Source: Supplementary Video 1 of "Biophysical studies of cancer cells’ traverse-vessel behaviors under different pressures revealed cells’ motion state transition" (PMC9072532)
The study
The authors built a microfluidic chip that traps single human breast cancer cells (mainly the MCF-7 line) at the mouths of narrow straight channels the size of capillaries. They apply fixed, low pressure differences for up to 4 h and follow how each cell behaves.

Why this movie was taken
It shows one typical cell under a pressure difference of 200 mbar across the whole chip (estimated drop on a trapped cell about 250 Pa). The cell is presumably MCF-7; the movie legend does not name the line. Transmitted-light image, 40x phase objective with 1.5x zoom; no fluorescent marker is described. Single panel: a narrow straight channel, 40 µm long, joins wider spaces at left and right. Channels were 7.5 x 6 µm or 6 x 5 µm in cross-section; which one is shown is not stated. Images were taken every 2 min; the printed clock fits hours:minutes, 00:00 to 00:46. No scale bar.

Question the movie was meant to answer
How do the position and shape of a single cell at a narrow channel change over time, if at all, under this constant pressure?

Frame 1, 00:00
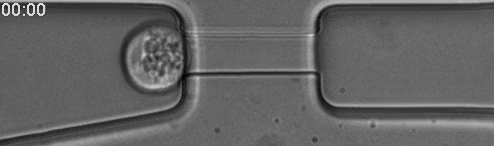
A single breast cancer cell, presumably MCF-7, is being pushed by a steady pressure difference against a capillary-sized opening, much as a circulating tumour cell might lodge in a microvessel. Its resistance to entry should come mainly from the actomyosin cortex, a thin contractile actin layer under the membrane whose tension keeps a suspended cell round; in MCF-7 cells, inhibiting myosin II cuts cortical stiffness by about 75% (PMC7576174). The cytoplasm and the stiffer nucleus resist deeper deformation. In micropipette work on other cells, entry begins when suction exceeds what cortical tension can balance at the mouth. T lymphocytes, with tensions near 150 pN/µm (PMC10225623), would need only tens of pascals at an opening this small, so about 250 Pa may be near or well above this cell's threshold. The movie can therefore test whether the cell holds, creeps in passively, or remodels its cortex and changes behaviour under a constant load.

At this moment the cell is stalled at the entrance. It is roughly one and a half times as wide as the channel, its free side is smoothly rounded, and only its channel-facing side is flattened across the mouth, with no clear tongue inside. No blebs are evident, consistent with an intact, tensed cortex. Granules, probably vesicles and other organelles, crowd the centre and channel side, leaving a clearer crescent at the rear. The nucleus cannot be identified with confidence, so its position relative to the opening is unknown.

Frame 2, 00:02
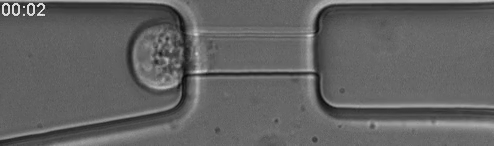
The cell has begun to enter the constriction: within two minutes a short tongue has pushed into nearly the first quarter of the channel, while the rear edge has moved about 2 µm toward the mouth. The load evidently overcame the resistance at the entrance, so the earlier "stalled" state was brief. The likeliest cause is passive viscoelastic creep, with the cortex stretching and cytoplasm flowing under pressure, but one interval cannot exclude active remodelling.

Granules appear inside the tongue, so organelle-bearing cytoplasm is entering, not just clear fluid. This argues against a fresh bleb, where membrane detaches from cortex and is at first organelle-poor, although a bleb could have filled between frames. The rear stays smooth and rounded, so its cortex is probably still under tension. Granules have also shifted forward, leaving a broader smooth zone behind them; this could be the nucleus or simply organelle-poor cytoplasm. Most of the cell remains outside.

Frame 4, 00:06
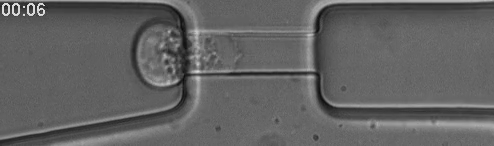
The cell keeps feeding itself into the channel: its tongue lengthens from roughly a quarter to a little over two-fifths of the channel, with similar advances in each two-minute step. The rear moves forward far less, and the body outside shrinks slightly. That is expected if a wide body supplies a narrow extension, and the cell is deforming rather than sliding in whole.

Granular cytoplasm streams past the mouth, but the front of the tongue is now a clear, organelle-poor cap with a ragged edge. This weakens my earlier argument against a bleb, since organelles trail behind the leading edge. Passive creep would usually give a smooth, rounded front, so the ragged one hints at active actin-driven protrusion or small blebs, perhaps aided by pressure; without an actin marker, these cannot be separated.

The rear stays smooth, without blebs. The clear zone there persists outside the channel; if it is the nucleus, the stiffest part has yet to enter.

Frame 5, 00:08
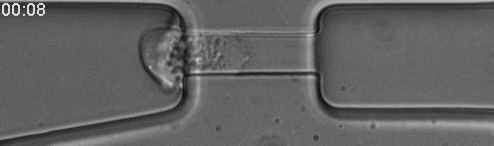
The cell is no longer behaving like a round drop pushed against a hole: its body outside the channel has changed shape within one two-minute step. The rounded rear has become lopsided, with one flank pulled almost straight toward a blunt corner against the chamber wall beside the mouth. On the other side, a thin, clear extension seems to reach up the wall. Constant pressure on a uniformly tensed cortex should keep the rear rounded, so the cell has probably begun remodelling its actin cortex, spreading on the wall and perhaps forming adhesions. A local bleb or uneven cortical relaxation could also contribute, and no marker separates these.

Meanwhile the tongue has advanced only modestly, to about half the channel, still tipped by a ragged, organelle-poor cap with granules following. Entry therefore continues while the rear reorganises. The smoother zone remains outside but is less distinct, so the position of the nucleus is still uncertain.

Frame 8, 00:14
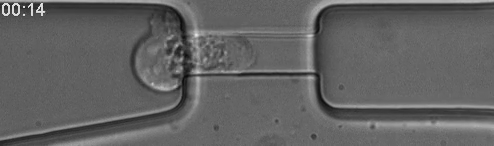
The cell has almost stopped entering, although the pressure is unchanged. Its tongue gains only about 5% of the channel length in six minutes and stays near the halfway point. The rear, flattened at 00:08, rounds up and bulges back about 2.4 µm (taking the channel as 40 µm long), mostly by 00:12, roughly to where it stood at 00:06. The blunt corner rounds off at the same time, so any attachment there was brief; its release could by itself let a tensed cortex draw the body round again. Renewed myosin contraction could do the same. Neither is passive creep, which should not push the rear upstream, but a change in the cell's depth as it rounds would also enlarge its outline.

On the opposite side, a lobe that was dark and blurred at 00:10 now extends broadly along the chamber wall, separated from the round body by a notch. It is mostly clear but holds a few granules close to the wall. It may be a bleb or an actin-driven protrusion spreading on the wall, and it takes cytoplasm that could otherwise have fed the tongue. The tongue's ragged front has become a smoother, rounded cap, which weakens the case for active protrusion there.

The smooth region is still outside. Two paler patches inside it stay about 6 µm apart and move together as the body changes shape, so it may be one solid structure: probably the nucleus, with the patches as nucleoli. Lodged at the mouth, it would add resistance.

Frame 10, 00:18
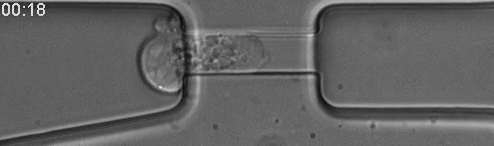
The cell has resumed entering under the same pressure, so the earlier halt was a pause rather than a lasting balance. Its tongue lengthens from just over half to about three-fifths of the channel, by roughly 2 µm and then 1.5 µm, while the rear gives back the roughly 2 µm it had bulged upstream. Cortical tension has probably eased, letting pressure drive cytoplasm forward again, although slow creep past a resistant nucleus could look similar.

Granules now sit mostly in the tongue and at the mouth, leaving the outer body largely smooth. The two paler patches there keep their spacing as the body moves, which makes the nucleus a likelier occupant of that region but does not identify it.

The lobe on the chamber wall keeps its shape until 00:16, then by 00:18 shows a smooth, clear, rounded knob with a pinched base, beside a part against the wall that still holds granules. The knob looks like a bleb, in which cytoplasmic pressure inflates membrane where the cortex is weak or detached. The lobe beneath it has already lasted about eight minutes, long for a bleb, so a protrusion spread on the wall fits that part at least as well. A small point on the tongue's cap could be a minor protrusion or a local bleb.

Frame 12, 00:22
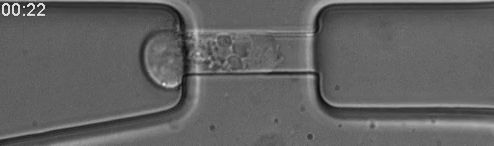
The cell is pulling in its side lobe while the rest of it advances faster into the channel. The knob on the chamber wall turns angular by 00:20 and the whole lobe is almost gone by 00:22, leaving a smooth, dome-shaped rear. This withdrawal alone would suit a bleb: in other cells, blebs expand in 10–30 s, then a new cortex forms and retracts them over 1–2 min (PMC4632591). But this lobe stood against the wall for about ten minutes and carried granules, so a protrusion that spread on the wall and then let go is at least as plausible, with only the knob being a bleb.

The tongue gains about 4% of the channel length in the first two minutes and nearly twice that in the next, reaching about three-quarters. The rear advances less than 1 µm in all. The faster step is the one in which the lobe disappears, so its contents may have helped feed the tongue. Passive creep alone would usually slow, so softening or cortical remodelling probably contributes.

Round, clear compartments about 4 µm across now stand out among the granules inside the channel. They may be vacuoles, or blebs seen face-on. Granules have nearly left the outer body, whose smooth interior may still hold the nucleus.

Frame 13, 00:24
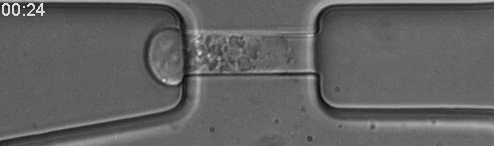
The cell keeps up its faster entry: the tongue gains about another 8% of the channel length (roughly 3 µm), reaching a little over four-fifths, while the rear advances about 1 µm. With the side lobe already withdrawn, its contents can no longer account for this pace. The main body is feeding the tongue, probably because the cortex has softened or a resistance at the mouth has eased.

The round, clear compartments travel forward about as far as the leading edge and keep their approximate size. Organelle-rich cytoplasm is therefore moving largely together, which favours vacuoles carried inside it over short-lived surface blebs. Granules fill the channel behind them.

The outer body shrinks but keeps a smooth, bleb-free dome, so its cortex probably remains intact and tensed. Its faintly mottled interior shifts forward with the rear but still lies mostly outside. If this is the nucleus, it has yet to pass the mouth and could still slow entry; without a nuclear marker, it could equally be organelle-poor cytoplasm.

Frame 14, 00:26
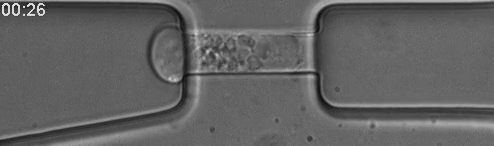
The cell keeps flowing into the channel. The tongue gains roughly another 6% of its length (about 2.5 µm) and nears nine-tenths, while the rear advances about 1 µm and the outer body shrinks a little. The pace is similar to the last step or slightly slower, so the cell has not returned to its earlier near-halt.

The new feature is what now crosses the mouth. The granule pack has moved forward by a few micrometres with the round compartments, leaving a smoother, granule-poor zone just inside the entrance, continuous with the smooth interior of the outer body. If that interior is the nucleus, its front may now be squeezing in, and entry has not stopped. Organelle-poor cytoplasm would look the same, and the optical edge at the mouth hides any nuclear boundary.

A few bright granules stay in the outer body beside the wall, so not all organelles have drained forward. The rear remains a smooth, bleb-free dome, probably still held by cortical tension.

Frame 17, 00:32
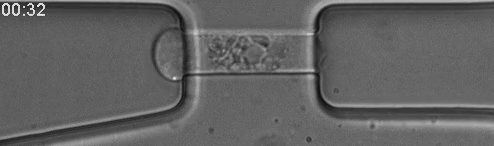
The cell has now threaded the whole channel: its front reaches the exit at about 00:30, and by 00:32 a faint, uneven edge pokes roughly 2 µm into the far chamber. Advance continues at about 2 µm per step, with no clear pause at the exit. The irregular edge could be a small bleb or an active protrusion where the wall's support ends, but it is too faint to tell.

The rear follows by only about 1.2 µm over the three steps, so the cell is still stretching. The granule pack moves forward about 2–4 µm, less than the tip, and the smooth, granule-poor stretch inside the entrance lengthens. If that stretch is the nucleus, it is being drawn in without blocking entry, but no boundary is visible.

The compartments no longer keep their size and shape: one clear space widens along the channel from about 4 to 5 µm while its neighbour flattens against the wall. Vacuole swelling or fusion is possible, as are compression and a change of focus.

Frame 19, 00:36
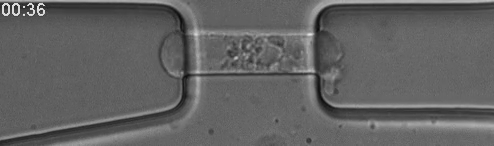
The cell is now emerging from the channel while its body still feeds in behind. Its front advances roughly 3 µm per step and stands about 8 µm inside the far chamber, so leaving the walls does not slow it. The rear advances about 0.8 µm, then 1.2 µm, and its smooth dome shrinks. The cell is still stretching, though the rear is slowly gaining pace.

Two kinds of front appear at the exit. A broad, organelle-poor cap bulges out, as expected when pressure pushes cytoplasm beyond confinement. On one flank, an irregular cluster grows and by 00:36 carries a finger-like lobe along the chamber wall, across the pressure axis. That suggests blebs from locally weak cortex or an actin protrusion exploring the wall; adhesion is unproven.

The granules and clear compartments move downstream together by about 5 µm. The compartment that had widened keeps doing so slowly, from about 5 to 6 µm along the channel, so this is a trend rather than a one-frame effect, although flattening could produce it without any gain in volume. The smooth stretch behind the granules lengthens, consistent with the nucleus entering, though no boundary confirms it.

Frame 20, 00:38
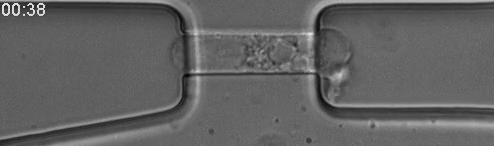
The cell has switched from stretching to moving through as a whole: its rear advances about 3.5 µm in this step, outpacing the front's roughly 2 µm, so its overall length stops growing. Little of the cell remains upstream, and that small rear cap is now no wider than the channel, while the front swells into a broad, organelle-poor bulge. If cortical tension is similar at both ends, the narrower rear cap would squeeze cytoplasm toward the wider front, so tension that once resisted entry may now help the cell leave.

The back of the granule pack moves forward 5–6 µm and the clear compartments somewhat less, so the granules crowd together. The smooth stretch behind them lengthens to about 17 µm. If it holds the nucleus, most of it is now inside, and its clearing the mouth could explain the faster rear; still no boundary shows.

The flank protrusion lengthens along the chamber wall toward its corner and becomes angular and irregular. This fits a simple round bleb less well, making an actin-supported or wall-attached protrusion more plausible, though clustered blebs remain possible.

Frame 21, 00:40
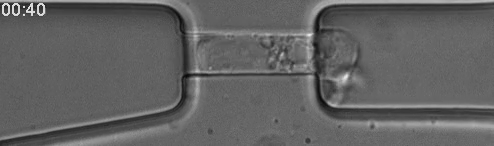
The cell has pulled its rear fully into the channel. The trailing edge advances about 7 µm in this step, twice its previous pace, while the front gains only 2–3 µm, so the cell shortens by roughly 5 µm. Upstream pressure pushes on the rear, but shortening also suggests that cortical tension, probably from myosin, or elastic recoil is drawing it in as the front widens. Release of a resistant part from the mouth could add to the jump.

The smooth, faintly mottled stretch, now nearly 20 µm long, lies wholly inside behind the granules. If the nucleus is there, it has passed the entrance, but the outline at its back may simply be the cell's rear membrane.

Granules and clear compartments move forward about 5 µm, and a round compartment now appears in the emerging bulge, so organelles are starting to exit. The flank protrusion has broadened into a lobe filling the chamber corner. That shifts the balance back toward a pressure-filled bleb, though wall spreading remains possible.

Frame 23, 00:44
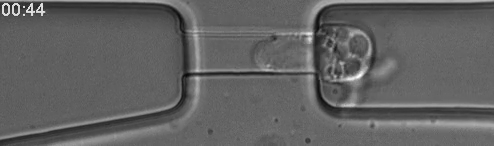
The cell is emptying out of the channel at an accelerating pace. Its rear advances about 7–8 µm and then about 9 µm per two-minute step, leaving about half the channel clear, while its front gains only 2–3 µm. The cell has therefore shortened by roughly 12 µm. Fewer micrometres of membrane now drag on the walls, and tension in the tightly curved rear should help squeeze contents into the wider bulge, so the same pressure probably moves the cell faster. Active myosin contraction could add to this.

Granules and clear compartments have almost all passed into the bulge. Several compartments, up to about 6–7 µm, show sharp borders inside the cell outline, strengthening the case for vacuoles over surface blebs; they may be rounding up as confinement ends. The smooth, mottled stretch trails in the channel and, if it contains the nucleus, would exit last.

The corner lobe persists. With the flank protrusion it grew from, it has lasted about ten minutes, longer than a classic bleb cycle of expansion within 30 s and retraction over 1–2 min (PMC4632591), so a protrusion lying on the wall or a lasting herniation fits better. A blurred extension, lying out of focus, lengthens downstream beyond the bulge; its nature is unclear.

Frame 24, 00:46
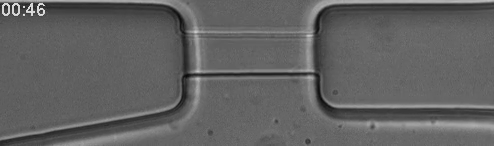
The cell has escaped: within this last step its trailing part, about 19 µm still in the channel at 00:44, clears the exit, and the whole cell leaves the field. Its rear must have travelled roughly 70 µm or more, against about 9 µm in the previous step. With less of the cell confined, wall drag and resistance to deformation fall, and rear tension favours release; the freed cell was then probably swept off by flow through the reopened channel. The release itself falls between frames, so its speed and any active contraction are unresolved.

The corner lobe and downstream extension vanish too, and no cell remnant is visible. This weakens the wall-spreading idea, since any adhesion was weak enough to let go, and suggests the cell left largely intact, though its viability is unknown. The nucleus was never confirmed.

Under constant pressure, then, this cell neither held nor crept steadily: it entered, paused, resumed, stretched through, then left abruptly. That favours changing cell mechanics, probably cortical, over simple passive creep, without proving it.

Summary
Steady pressure pushes a presumed MCF-7 cell into a narrow channel, while its cortex, cytoplasm and nucleus resist deformation. At 00:00 the round cell sits flattened against the mouth. By 00:08 a tongue reaches about halfway in and the rear is drawn flat toward the wall. From 00:08 to 00:14 entry nearly stops, the rear rounds up again, and a lobe settles on the chamber wall. This probably reflects a brief attempt to spread, then renewed rounding by cortical tension. Entry resumes by 00:18, and the lobe has almost gone by 00:22. The tongue then advances faster, carrying granules and round compartments, and its front reaches the exit at about 00:30.

As the front swells in the far chamber, the rear speeds up: it lies fully inside the channel at 00:40, and about half the channel is clear by 00:44. By 00:46 the cell has left the field. Shrinking confinement and rear tension would favour this fast exit, with flow probably carrying the cell away. Active contraction may contribute, but was not measured.

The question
The movie answers this clearly for one cell: position and shape both change greatly under constant pressure. The cell goes from round and outside (00:00) to half-entered with a side lobe (00:14), a long plug with a rear dome (00:24), a body spanning the channel and bulging at both ends (00:38), then gone (00:46). Its progress is uneven: entry, near-halt (00:08–00:14), renewed and faster entry (00:18–00:24), then accelerating rear release (00:38–00:46). In the paper's companion movie, at 100 mbar, another cell also sends in a tongue within minutes, but its body spreads on the chamber walls, its nucleus stays outside, and it never passes in 4 h.

Why this happens is answered only partly. The pause and rear rebound favour changing cell mechanics over simple creep, but local pressure and actomyosin were not shown. One cell per pressure cannot establish how typical this is, and the final release falls between frames. Distances assume the stated 40 µm length; the channel then looks about 12 µm wide, broader than either stated cross-section, so they may be overestimates.

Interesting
First, the side lobe forms around the halt and retracts as entry speeds up. It lasts about ten minutes, long for a bleb. It may be a wall-spreading protrusion that loses to the pressure, as the companion cell's did not, or a lasting bleb that vents it. I am confident of the timing, less of the cause. Image F-actin and myosin every few seconds, with and without blebbistatin, and on non-adhesive walls.

Second, the granules lead and a smooth region trails throughout. Two pale patches in it keep a spacing of about 6 µm for at least the first 20 minutes, resembling the nucleoli visible in the companion cell, so it is probably the nucleus, entering last by chance of orientation or because it is stiffer. Label DNA, record starting orientation, and compare transit times, also after lamin A/C depletion.

Third, round, clear compartments become prominent inside the channel from 00:22. One lengthens from about 4 µm (00:24) to over 6 µm (00:38), and several reach 6–7 µm at the exit. They may be vacuoles that swell or fuse, or existing ones being flattened. I favour vacuoles and trust the widening in outline, but not yet a gain in volume. Use membrane, lysosome and fluid-uptake dyes with z-stacks.

